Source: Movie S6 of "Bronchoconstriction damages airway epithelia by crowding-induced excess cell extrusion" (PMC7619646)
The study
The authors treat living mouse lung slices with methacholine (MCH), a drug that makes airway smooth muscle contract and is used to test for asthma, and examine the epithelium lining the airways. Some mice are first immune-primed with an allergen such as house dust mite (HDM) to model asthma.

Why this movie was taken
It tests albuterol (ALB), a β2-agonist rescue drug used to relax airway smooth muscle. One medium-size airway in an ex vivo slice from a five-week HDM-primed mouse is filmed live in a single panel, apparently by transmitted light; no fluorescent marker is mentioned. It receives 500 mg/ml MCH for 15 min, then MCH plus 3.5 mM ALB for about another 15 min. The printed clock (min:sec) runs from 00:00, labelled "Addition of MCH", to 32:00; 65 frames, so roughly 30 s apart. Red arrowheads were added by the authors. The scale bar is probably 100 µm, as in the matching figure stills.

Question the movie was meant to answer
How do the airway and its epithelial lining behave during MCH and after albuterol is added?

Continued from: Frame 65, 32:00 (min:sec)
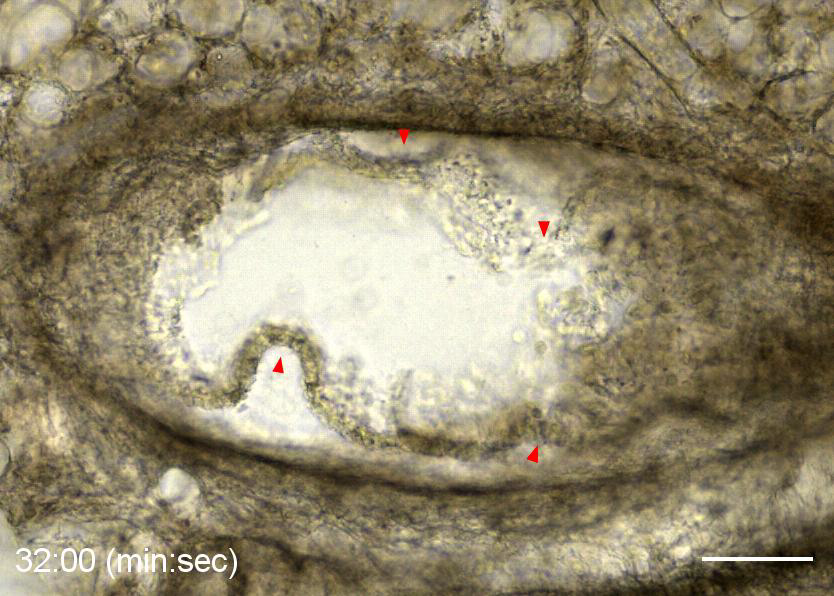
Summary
In a bronchiole, epithelium is anchored to a muscle-wrapped wall, so muscle shortening compresses the lining. Methacholine drives that shortening through M3 receptors; albuterol opposes it through β2 receptors and cAMP. This airway showed no measurable constriction: tissue spreading enlarged its lumen by about 16% in the first four to five minutes, a block shift of the slice followed by 04:00, and the outer walls never came closer together than at the start. Its lining nevertheless came away. A gap faint at 05:00 became a blister by 08:00, and by 12:00 continuous epithelial strips were lifting on both long walls over an almost stationary wall. The exchange to albuterol plus methacholine hid the tissue from 15:30 to 16:30. By 17:00 one strip formed an arch over a space about 50 µm deep, which reached about 75 µm at 22:00 and 80–85 µm by 26:00, then held to 32:00. Toward the far end the opposite lining also kept peeling and became loose and granular. Muscle tension may have contributed, but fluid entry, osmotic stress and allergen-weakened adhesion remain possible. Round bodies appeared in the lumen, but I saw none leave the lining.

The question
The movie answers this partly. For the epithelium the answer is clear: it separates during methacholine (05:00–15:00), separates further after albuterol arrives (17:00–26:00), and stays detached (30:00–32:00). Albuterol did not reverse the damage within 16 minutes. For the muscle the answer is poor, because no visible constriction preceded albuterol, so relaxation could not show. The same study's Movie S2 shows that another HDM-primed airway can narrow strongly in this preparation. Cell extrusion is unproven here: loose bodies from 18:00 are suggestive only. The hidden exchange prevents assigning the jump between 15:00 and 17:00 to either drug or to flow. Without a matched airway kept in methacholine alone for 32 minutes, I cannot say whether albuterol slowed, worsened or did not affect peeling. The authors' legend to Movie S7 reports reattachment when gadolinium, a blocker of stretch-activated channels, is added with albuterol.

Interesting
First, the epithelium detached without ring closure. Near-isometric muscle tension may shear it loose, the early spreading of the tissue may have strained its attachment, or the roughly 2.5 M drug may act osmotically. I am confident of the mismatch, unsure of the cause. Compare an osmolarity-matched solute, and methacholine with atropine or a myosin inhibitor.

Second, the arch stayed a cohesive sheet while the lining near the second arrowhead loosened into rounded cells (22:00–32:00). Cell–cell and cell–matrix adhesion may fail separately by region. Confidence is moderate, since focus varies. Stain fixed slices for E-cadherin, integrin β4, laminin and basal-cell keratin 5, which would also locate the plane of splitting.

Third, the detached lining itself narrowed the open lumen beside the arch from about 210 to 120 µm, roughly 40%, while the outer wall stayed wide. Such flaps might obstruct airflow that relaxing muscle cannot restore. The narrowing is clear in this plane; its importance in vivo is a guess. Three-dimensional imaging and albuterol-treated living mice could test it.

